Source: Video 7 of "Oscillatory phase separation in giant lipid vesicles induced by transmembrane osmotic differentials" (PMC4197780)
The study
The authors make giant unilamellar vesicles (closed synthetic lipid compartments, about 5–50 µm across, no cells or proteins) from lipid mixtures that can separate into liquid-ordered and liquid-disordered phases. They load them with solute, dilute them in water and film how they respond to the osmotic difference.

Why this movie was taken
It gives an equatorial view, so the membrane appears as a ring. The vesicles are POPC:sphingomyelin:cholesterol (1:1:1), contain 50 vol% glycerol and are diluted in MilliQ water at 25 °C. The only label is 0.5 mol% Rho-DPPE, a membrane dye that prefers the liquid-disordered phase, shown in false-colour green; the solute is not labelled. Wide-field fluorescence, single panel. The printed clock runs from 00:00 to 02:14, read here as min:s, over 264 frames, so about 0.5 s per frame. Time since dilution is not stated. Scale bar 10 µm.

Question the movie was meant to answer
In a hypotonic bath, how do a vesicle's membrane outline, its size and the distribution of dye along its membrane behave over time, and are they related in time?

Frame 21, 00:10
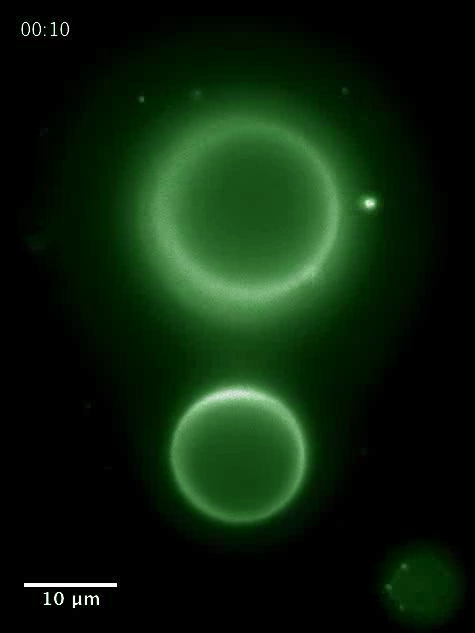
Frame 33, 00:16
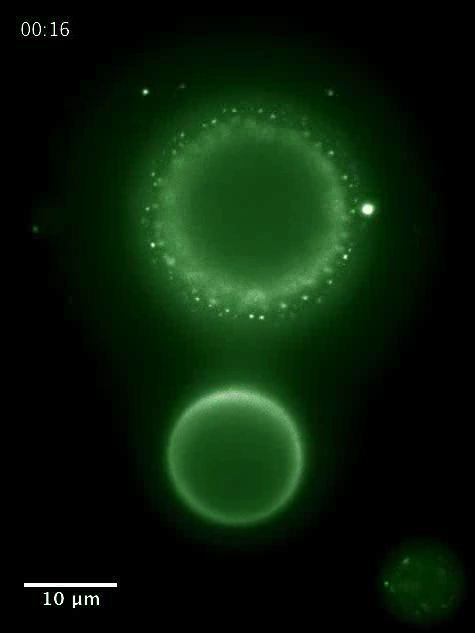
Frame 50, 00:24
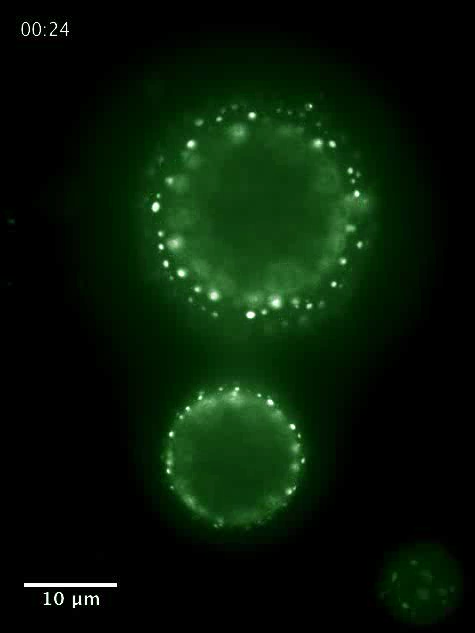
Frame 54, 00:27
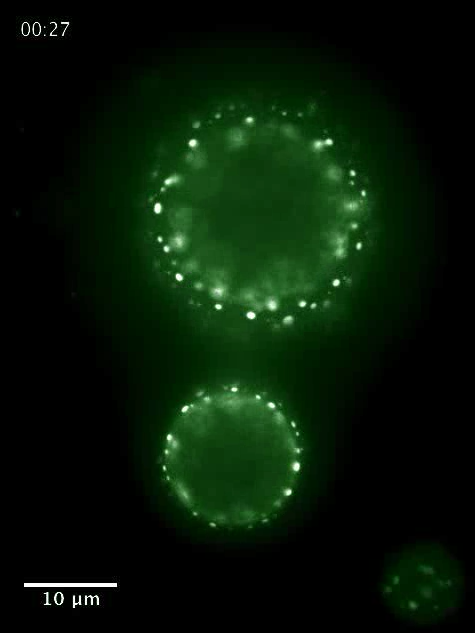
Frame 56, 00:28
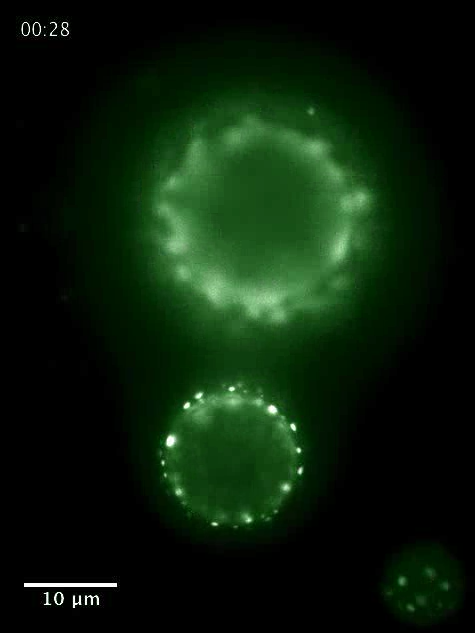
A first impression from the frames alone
A rim-hugging body travels about a quarter turn around the larger vesicle, through two bursts. A compact, dye-bright body sits on the flank near 00:07-00:18. It lies part-way up near 00:30-00:45, further round near 00:57-01:16, and close to the far pole by 01:27-01:50. My notes called it particles drifting in depth, but in sampled frames it keeps to the rim and its angle advances in one direction, roughly 90 degrees in 100 s. Free diffusion should take it away from the rim or back and forth. Either the vesicle is slowly rotating or rolling with a tethered bud or daughter vesicle, or the body is migrating along the membrane. The sense of turning is opposite to what a simple shear would give if it also drove the two vesicles' opposite drifts, so passive shear is not an obvious cause. It could be more than one body, since it blurs and re-sharpens.

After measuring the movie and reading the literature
A speck slides around a drifting lipid vesicle
In one movie a single bright speck about a micrometre wide ends up roughly a quarter turn around a large lipid vesicle while patches in the membrane do not turn with it, most likely a small loose or weakly stuck vesicle wandering over its surface, although what drives it was not established.

What drives this body is not established, and contact with the membrane was never seen. What is seen is narrower: in 1 movie, 1 body ends about 78 degrees around the larger vesicle between frames 12 and 188-192.

The journey is not the smooth, rim-hugging one described. For the first 17 s after it comes into focus its angle barely changes (0.025 degrees per frame), and it stays within about 10 pixels in the laboratory frame while the vesicle moves 9 pixels towards it. Before that it had moved outward, so it was not always still. Its projected radius is 107-119 pixels early and 82-90 later, against a domain ring of about 102. It backs up about 6 degrees near frames 88-100. It is hidden or faint at frames 120-170, so identity there is inferred, and it is lost after about 195.

Whole-vesicle rotation is not supported. In 3 of 3 demixed windows the domains drift little and with no common sense (+0.17, -0.15, 0.00 degrees per frame; 30, 22 and 29 tracks). While mixed the membrane carries no domains, so rotation then is untested; the lower-right body turning the opposite way argues against it. Neither of 2 bursts gives an angular step, though motion begins within the first burst window.

The best account, about 55%, is a small vesicle or lipid aggregate loosely associated with the large one and wandering over or beside its surface. The large vesicle drifts steadily right and down while the third stays nearly still, and 6 of 7 external bodies turn the way relative flow predicts; 1 goes against it. Size tells against this account: sliding contact gives only 15 of 78 degrees, and the arc is 2.6-2.9 times the thermal estimate, itself biased low. Some unidentified drift is likely. A bound, migrating body (20%) or a swap of bodies (15%) remains possible.

None of 4 other movies opened shows a directed quarter turn; in Video 6 satellite vesicles on a rim change angle by eye. The source paper, read by keyword, uses this movie for pores only; Figure 5-figure supplement 1, the one figure showing it, leaves the body unmarked. The nearest opened paper describes colloids diffusing close to giant vesicles and cites orbiting ones. What is left as new is one unexplained instance, of low interest.

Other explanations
Roughly exclusive shares with the 55% above.
1) One body bound to the membrane (adhered or tethered) and migrating along it: 20%. For: radius stays within 82-100 px from frame 57. Against: early radius swings 107-119-105 px. The test needed, contact or a tether, cannot be made in wide-field without depth.
2) More than one body, a swap in frames 120-170: 15%. For: hidden or faint there. Against: angles join without a jump.
3) Whole-vesicle rotation or rolling with a bud: 5%. Domain drift +0.17 +/- 0.06, -0.15 +/- 0.08, 0.00 +/- 0.09 deg/frame (mean, s.e.m.). In window 1 domains turn about +4 deg while the body holds; its later rate is 0.5-1.1 deg/frame. The opposite-going neighbour argues against it. Untested in the mixed phases, when most of the advance occurs, because no domains exist.
4) Driven by bursts or pore jets, or other: 5%. No angular step at 2 of 2 bursts tested; onset of motion does fall in the first burst window (frames 46-57), which counts for it.
5) Stage drift or file artefact as sole cause: effectively excluded, since the third vesicle is nearly static and bodies turn in opposite senses.
Whether the body is outside, above, below or inside the vesicle late on cannot be told: focused images at radius 84-92 px lie inside the domain ring, and overlap or lensing by the glycerol-filled vesicle is untested.

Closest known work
Nearest opened: PMC9101053. Janus colloids diffuse close to giant vesicles without adhering; its introduction cites orbital motion of self-propelled colloids around giant vesicles (Sharma et al. 2021, not opened). Same: micrometre body going round a giant vesicle. Differs: active or forced colloids, no swell-burst cycles.
PMC8517973 (opened): tethered liposomes diffuse and are driven along a supported bilayer by shear. Same: flow plus diffusion of a small vesicle. Differs: planar bilayer, about 50 nm, imposed flow.
PMC11025115 (opened): rods adhere without deforming the membrane ('surfing'). Differs: depletion attraction, rods.
PMC12636076 (opened): small vesicles wrapped by large ones. Differs: wrapping, not travel.
Left as new: only one unexplained instance beside a swell-burst vesicle.

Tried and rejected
A check's body track used wrongly converted seeds; a check replaces it. Small-vesicle radius fits in a check jumped between 48 and 66 px and are unused. The Video 6 kymographs lost the vesicle at times; only images are used. Domain co-rotation: tested, not found. Steps at the bursts: not found in 2 of 2. Contact-slide model: right sense, too small, 15 of 78 deg. Pure diffusion: disfavoured. Sense-of-turn count: 6 of 7, with 1 against.

